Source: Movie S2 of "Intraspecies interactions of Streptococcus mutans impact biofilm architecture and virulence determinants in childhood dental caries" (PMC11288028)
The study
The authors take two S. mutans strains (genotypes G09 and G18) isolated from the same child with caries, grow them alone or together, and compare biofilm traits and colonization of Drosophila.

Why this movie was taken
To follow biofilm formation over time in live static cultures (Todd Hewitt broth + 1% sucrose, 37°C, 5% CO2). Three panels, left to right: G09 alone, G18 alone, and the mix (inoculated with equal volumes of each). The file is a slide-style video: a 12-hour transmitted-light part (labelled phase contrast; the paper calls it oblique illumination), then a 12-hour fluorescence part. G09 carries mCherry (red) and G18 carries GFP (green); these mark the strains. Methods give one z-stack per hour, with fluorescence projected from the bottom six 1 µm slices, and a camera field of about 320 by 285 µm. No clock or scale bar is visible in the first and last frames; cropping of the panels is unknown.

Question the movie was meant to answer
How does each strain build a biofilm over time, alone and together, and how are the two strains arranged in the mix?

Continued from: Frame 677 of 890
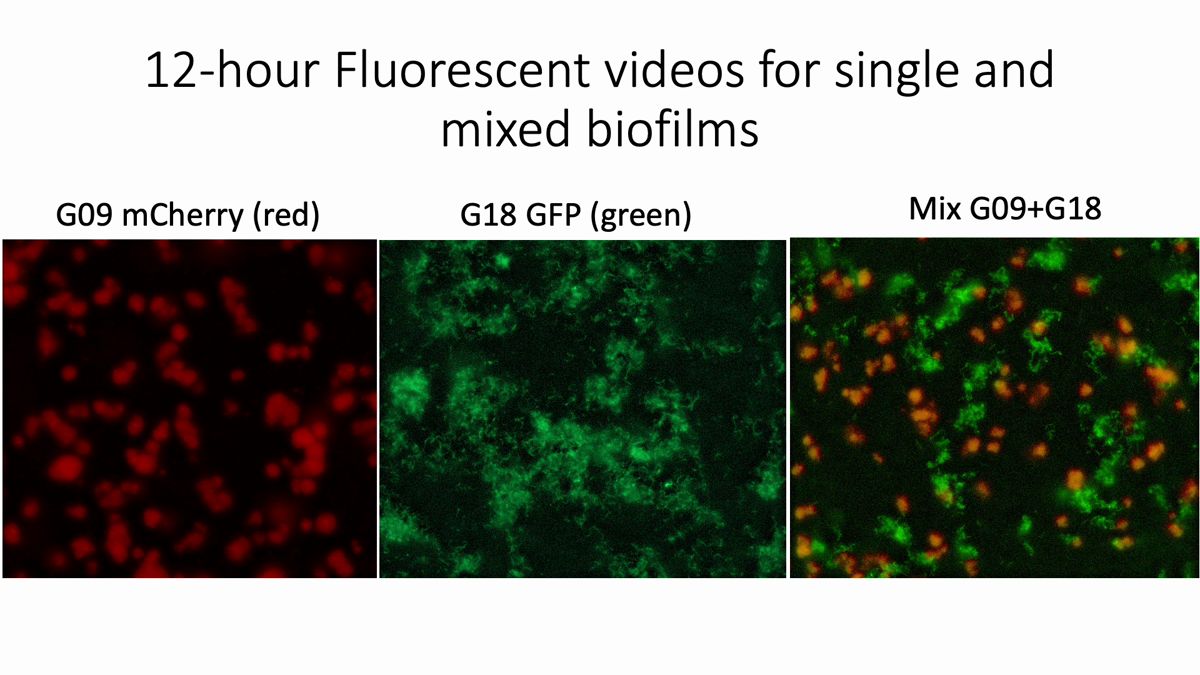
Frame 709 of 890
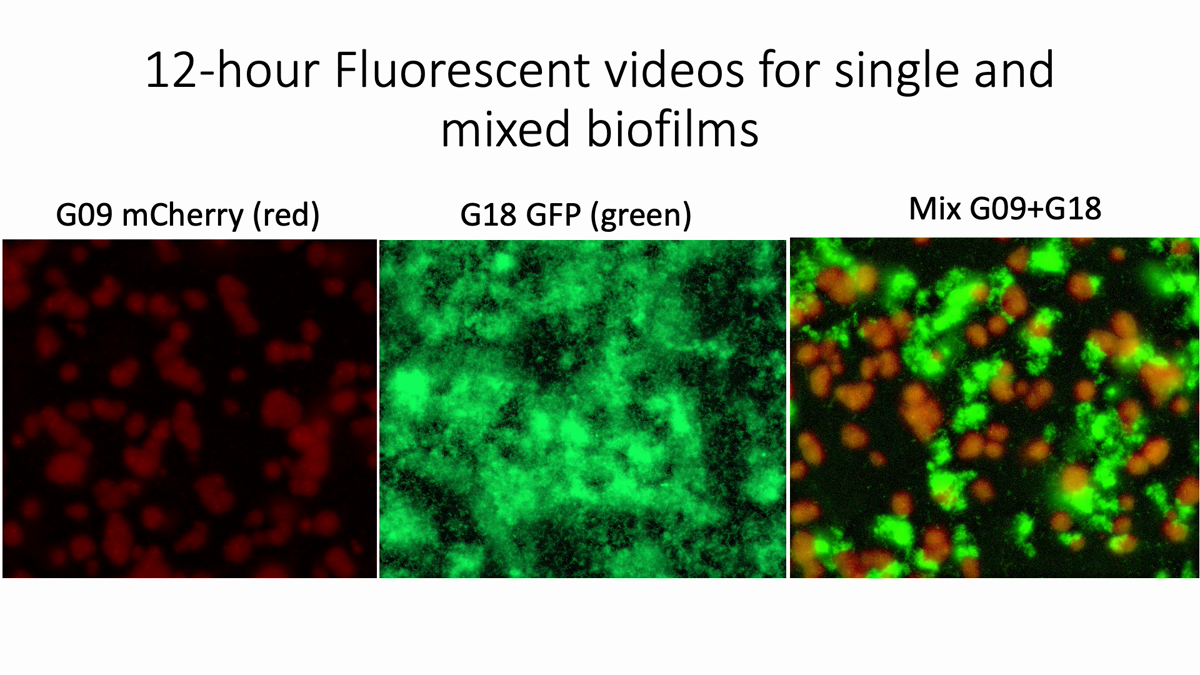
G18 closes its mesh into a lawn: over two hourly pictures, its tangles merge into thick, hazy GFP masses, and short chains and specks fill much of the former gaps. More cells, thicker patches and accumulating GFP probably all contribute, so brightness alone overstates growth. The specks give G18's grainy infill a labelled counterpart.

G09 alone keeps growing while its mCherry dims: the mounds widen from about 13 to 15 µm, their peak signal falls by about a quarter, and the total mCherry per mound stays level. Expansion that spreads a fixed amount of fluorescent protein over more cells fits well. From other work, oxygen shortage in growing biofilms holds back the fluorescence of both GFP and mCherry (PMC6037777), so stalled maturation is a likely cause; reduced expression is another. Acid is a weaker candidate, because mCherry tolerates low pH better than many GFPs.

In the mix, G09 clumps swell into rounder domes, reaching about 16 µm, and some fuse. G18 packs into denser patches beside and around them but leaves more open ground than when alone, as expected from its smaller start. The mosaic persists, with overlap mainly where domains meet, and neither strain visibly displaces the other.

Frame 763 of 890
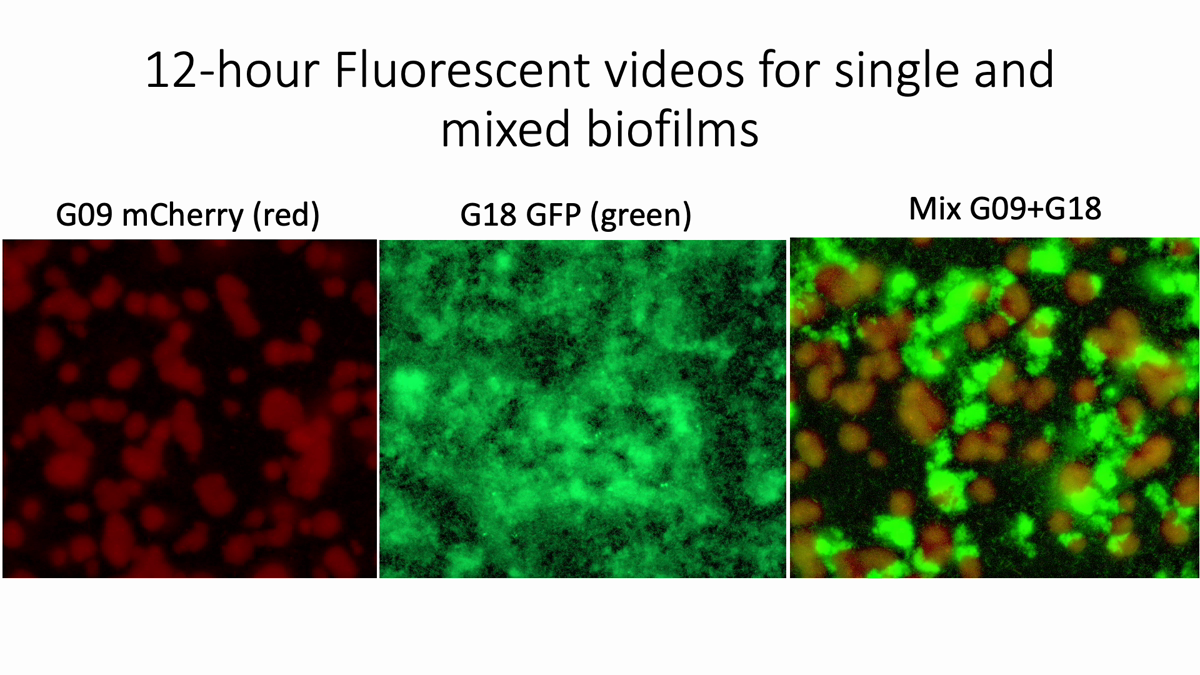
G18 evens out its lawn: in one hourly step, GFP specks and short chains fill much of the remaining gaps while its thickest patches begin to dim. The dimming patches keep their places, so cell loss is unlikely; acid could quench GFP, and low oxygen could limit new GFP. In the mix, by contrast, G18's patches are still brightening, so the turn has not yet reached them.

In the mix, sparse GFP specks appear across formerly dark ground, making G18 a likely contributor to the grainy layer seen there earlier. G09's domes broaden from about 16 to 19 µm and more neighbours merge, while their mCherry drops by about a fifth and their total signal rises little. This repeats what G09 alone did an hour before, so growth without matching new fluorescence again fits, and the domes' persistence argues against replacement by G18.

The domes' GFP-channel signal rises as their mCherry falls, even in domes lying away from G18 patches. Bleed-through from mCherry alone would not do that; autofluorescence, scattered G18 light or overlying G18 cells could.

G09 alone brightens again as its mounds reach about 17 µm, making bleaching a weaker explanation for its earlier dimming.

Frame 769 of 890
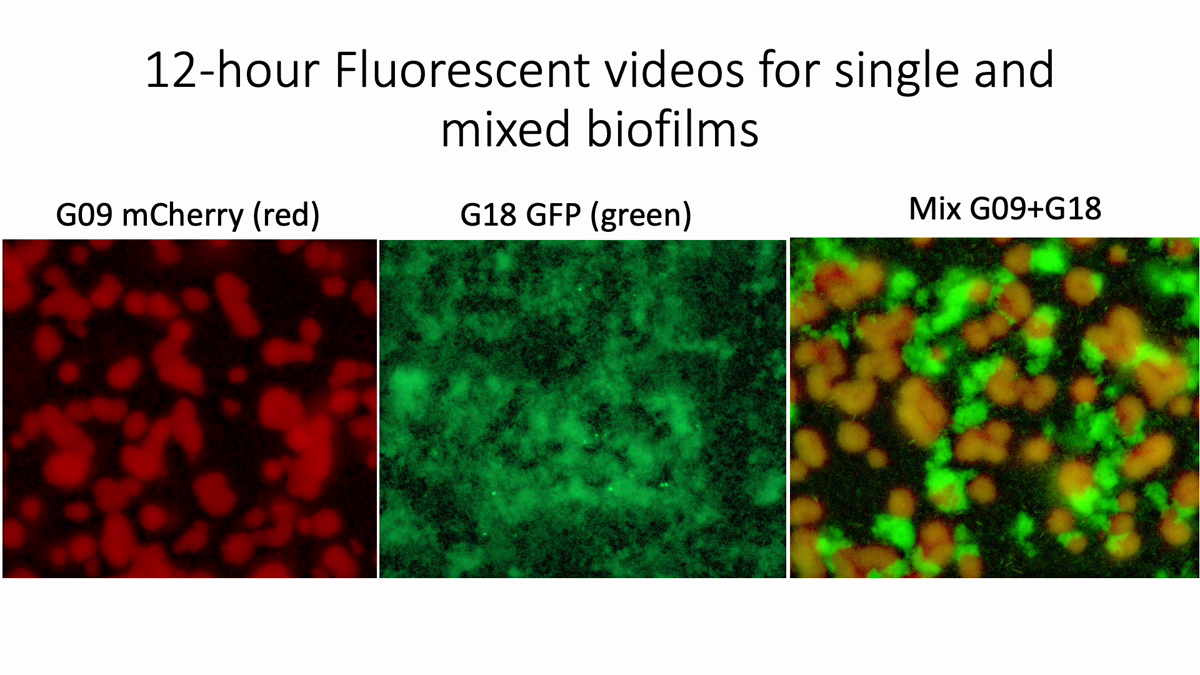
G18 loses GFP signal without losing its biofilm: its patches dim by about a third alone, and now start to dim in the mix too, an hour later, yet keep their positions. Background light in the GFP channel stays close to its earlier level, so the fall is not a change of display scale. Acid is a good candidate: *S. mutans* microcolonies have been measured at about pH 5.5 after sugar (PMC3585301), and EGFP is dimmed by acid that leaves mCherry nearly unaffected (PMC4474633). Low oxygen fits less well, because it should also slow mCherry maturation. A few pinpoint spots stay bright as the lawn around them fades; they may be cells holding more GFP or unusually resistant to acid.

G09's mCherry brightens strongly while its mounds still widen, from about 17 to 19 µm alone and 19 to 22 µm in the mix, part of which may be blur from taller, brighter mounds. Growth and reporter recovery therefore both contribute.

In the mix, G09's domes strengthen in both channels just as neighbouring G18 patches fade. This weakens overlying G18 cells and scattered G18 light as the source of the domes' GFP-channel signal, and favours autofluorescence or bleed-through. The mosaic is unchanged, with no visible displacement of either strain.

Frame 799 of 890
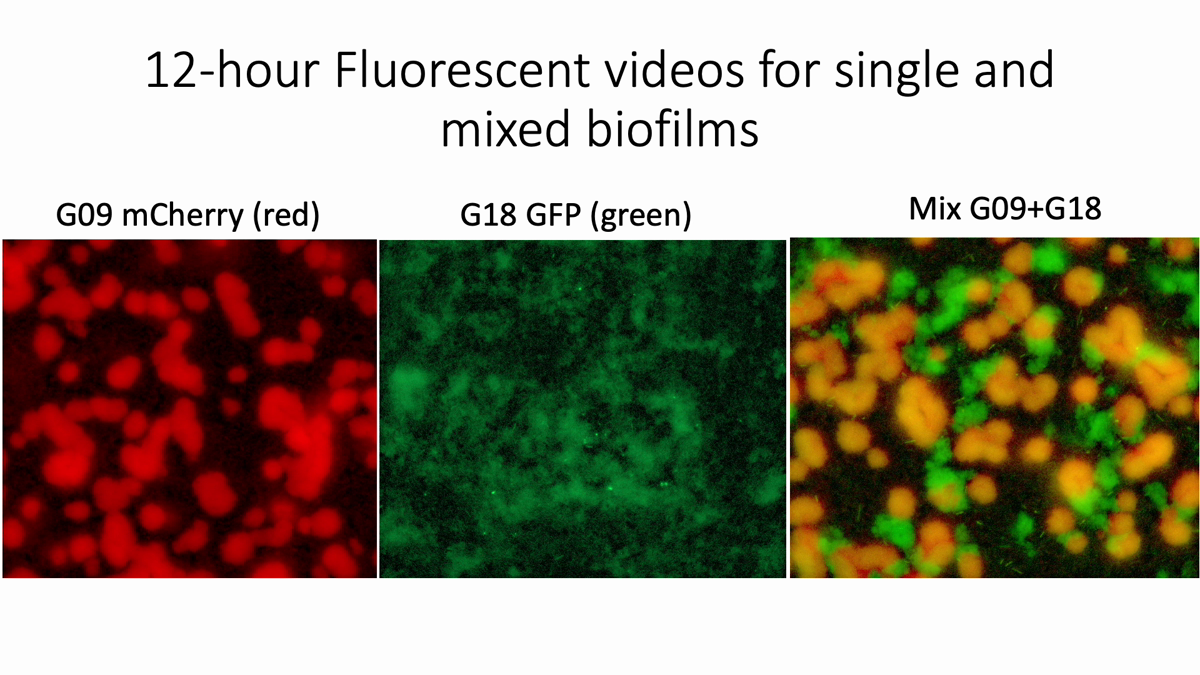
G18 loses more GFP signal while its biofilm stays in place, and G09 gains mCherry in mounds that barely widen. After a held picture, both changes arrive in a single hourly step. Because G18 fades alone as well as in the mix, G09 is not needed for the fading, and the growing dominance of mCherry in the mix is not evidence that G09 is winning.

Accumulating acid remains a good candidate for dimming GFP, with protein turnover or bleaching also possible; the steady GFP background argues against a display change. Pinpoint bright spots again outlast the G18 lawn. G09's brightening without much spreading would fit slowing division, since stable mCherry is then diluted less as it matures, but upward growth could contribute.

In the mix, G09's domes again strengthen in the GFP channel while G18 patches fade, now in step with their mCherry, further supporting bleed-through or autofluorescence. Broken mCherry haze also grows in the gaps of G09 alone, from blur of the mounds, a thin layer of G09 cells, or both. The mosaic keeps its borders, with no visible detachment or invasion.

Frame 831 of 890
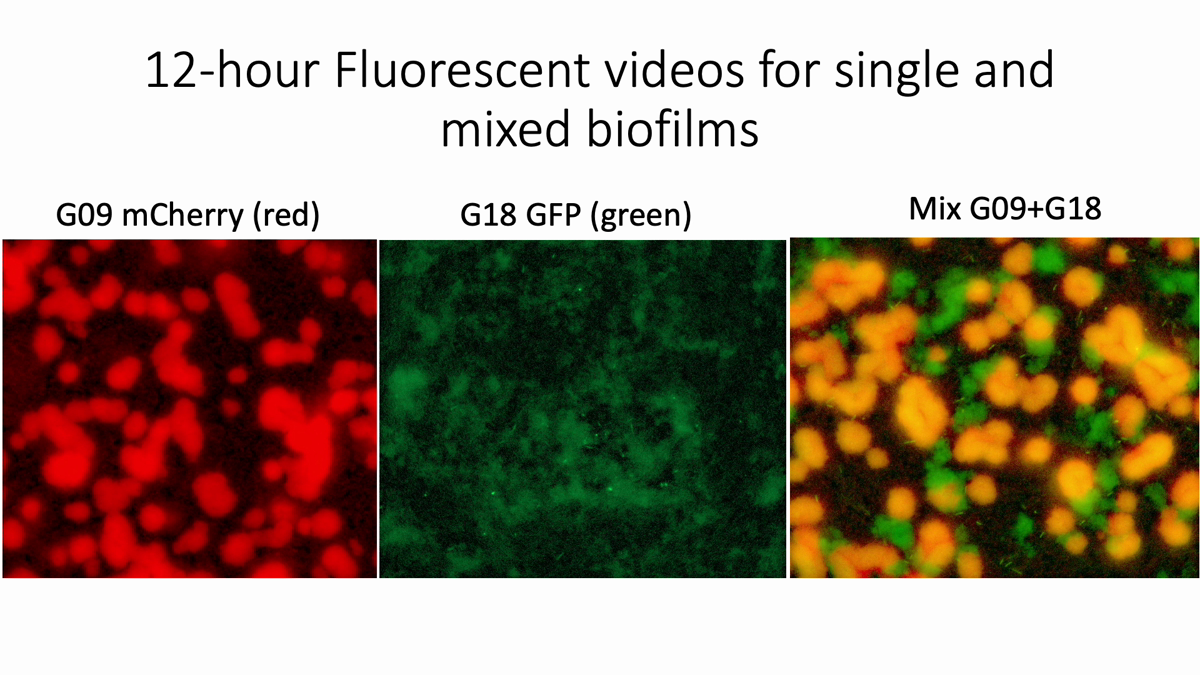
G18 fades again while its biofilm stays put, and G09 gains mCherry inside mounds that keep their outlines; as before, a held picture ends in one hourly step. Sideways growth has nearly stopped in both strains, and in the mix neither builds new colonies in the ground still open between them. That points to cohesion, or to acid and spent sugar, more than to crowding.

In the mix, short straight segments between colonies show a weak signal in the GFP channel that stays about constant while the G18 patches dim. They resemble the segments seen from the start in every culture, including G09 alone, which carried little of either marker. Their steady glow therefore looks more like autofluorescence of unlabelled or dead rods than GFP in slow G18 cells, though this is a guess. They have not grown into colonies.

G09's domes brighten in both channels in proportion while G18 fades, again favouring bleed-through or autofluorescence over G18 cells inside them. The mosaic's borders hold, with neither strain visibly displaced.

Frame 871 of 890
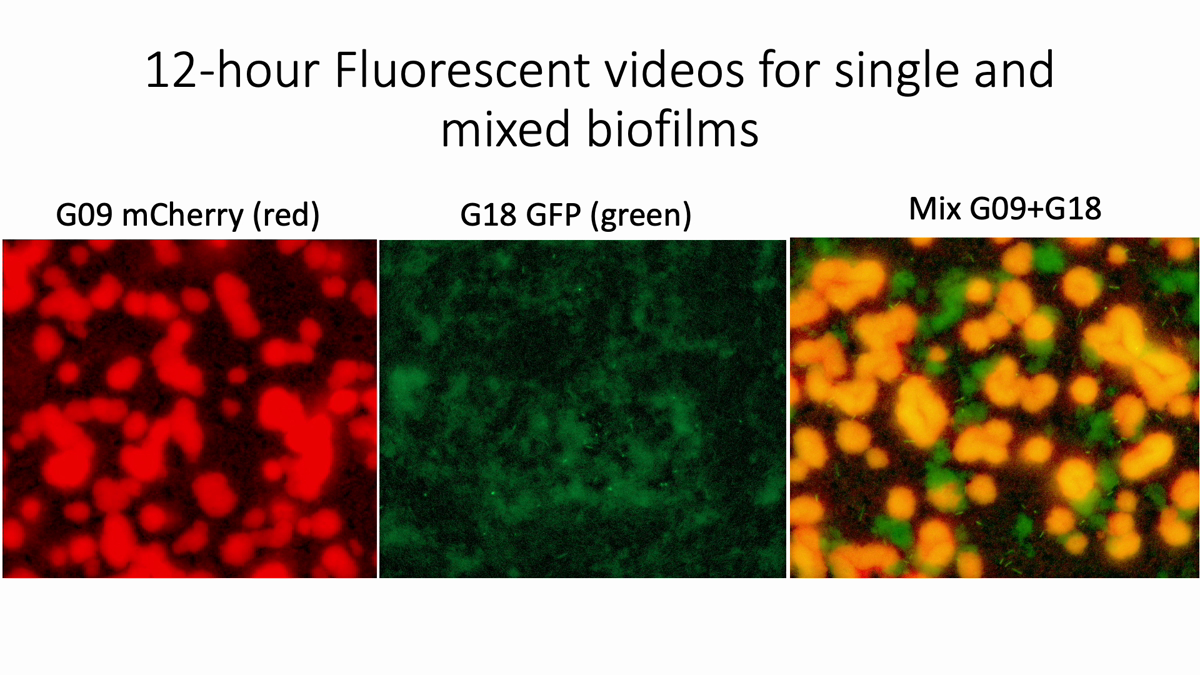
G18 and G09 have essentially stopped spreading and hold a settled mosaic, while their reporters drift further in opposite directions. One hourly step dims the G18 patches in the mix, including those pressed against G09 domes, yet their positions and borders stay. G18 alone fades only slightly, so its decline is levelling off. Continued acid quenching of GFP remains a good explanation, and lower GFP production in starved cells is another. The short straight segments between colonies stay visible in the GFP channel, mostly at fixed places and without growing or fading, which again sets them apart from G18's chains.

G09's domes strengthen in both channels with almost no widening, which again favours bleed-through or autofluorescence over mixed cells inside them. Near-saturated mCherry would hide further increases. The dark gaps in the mix gain a faint, mottled mCherry haze, as they do in G09 alone; blur from the tall domes probably contributes, and sparse G09 cells are possible.

Overall, G09 and G18 grow as neighbouring, largely separate domains, and final brightness cannot rank their abundance.

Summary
Each *S. mutans* strain builds its biofilm mainly by keeping daughter cells near their founders, but the two pack them differently. No clock is shown, but each part steps through 12 pictures, one per hourly stack and about 30 frames apart, with the panels at most two frames out of step. The first picture is held to frame 192, so the early stillness is not lag. Growth shows at once in the second picture, and about a third of the patches there are new arrivals from the broth. By frames 283–345, G09 forms compact mounds that swell and fuse, while G18's chains spread into a low, loose lawn. From other work, insoluble glucan turns loose chains of this species into dense clusters (PMC13101519), so a strain difference in glucan is a good guess. Fine-grained, partly fixed cover fills the gaps by frame 465, and remodelling then slows.

The fluorescence series replays the same fields and hours from near frame 527 and assigns mounds to G09 and tangles to G18 by frame 637. In the mix, both expand as neighbouring domains through frame 763. Mounds widen until about frame 799, then nearly stop, while GFP fades and mCherry brightens. Acid and sugar depletion may contribute.

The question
The movie answers this clearly for architecture and largely for arrangement. G09 alone builds discrete mounds that merge; G18 alone builds a spreading chain mesh that becomes a lawn (frames 283–465 and 637–763). In the mix, each strain keeps its habit, giving a mosaic of G09 domes with G18 patches between and against them (frames 637, 763, 871). At the same hour, G09 mounds are as wide in the mix as alone (about 10 µm across at the fifth picture) and later slightly wider, so G18 does not visibly slow them. G18 leaves more open ground than when alone, but it began with only about a third of the labelled area. Neither displaces the other. The movie does not settle vertical layering, relative abundance or competition, because slices are projected, brightness drifts and only one field per culture is shown. The study's separate confocal view of a mixed biofilm shows the same mosaic, with domes rising above the G18 layer.

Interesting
1. G18's GFP peaks and then falls while its patches stay put, from frame 739 alone and an hour later, from 769, in the mix. Background stays near its starting level, so display scaling is unlikely. Acid quenching of GFP is plausible (moderate confidence); lower expression or bleaching remain possible. mCherry per area also dips as mounds grow, near 709 alone and an hour later in the mix, which suggests a change in the whole culture such as oxygen loss. Buffering, pH and oxygen sensors, and swapped fluorophores would test this.

2. Short straight segments, about 7–14 µm long, occur in all three cultures. Nearly all change place between the early hourly pictures, carry little of either marker and found no visible colony; late in the mix they keep a steady weak GFP-channel signal while G18 fades. They are probably not ordinary cells of either strain, perhaps unlabelled or dead rods from the medium (a guess). Imaging uninoculated medium, viability staining and sequencing would help.

3. G09 domes in the mix gain GFP-channel signal. Between 709 and 763 it rises while mCherry falls, so bleed-through alone does not explain it; later the two rise together while G18 fades. Autofluorescence, with some bleed-through, is more likely than embedded G18 cells (fairly high confidence), because in the confocal view the domes are as dark in GFP as open ground. Imaging G09 alone in the GFP channel at identical settings would decide.

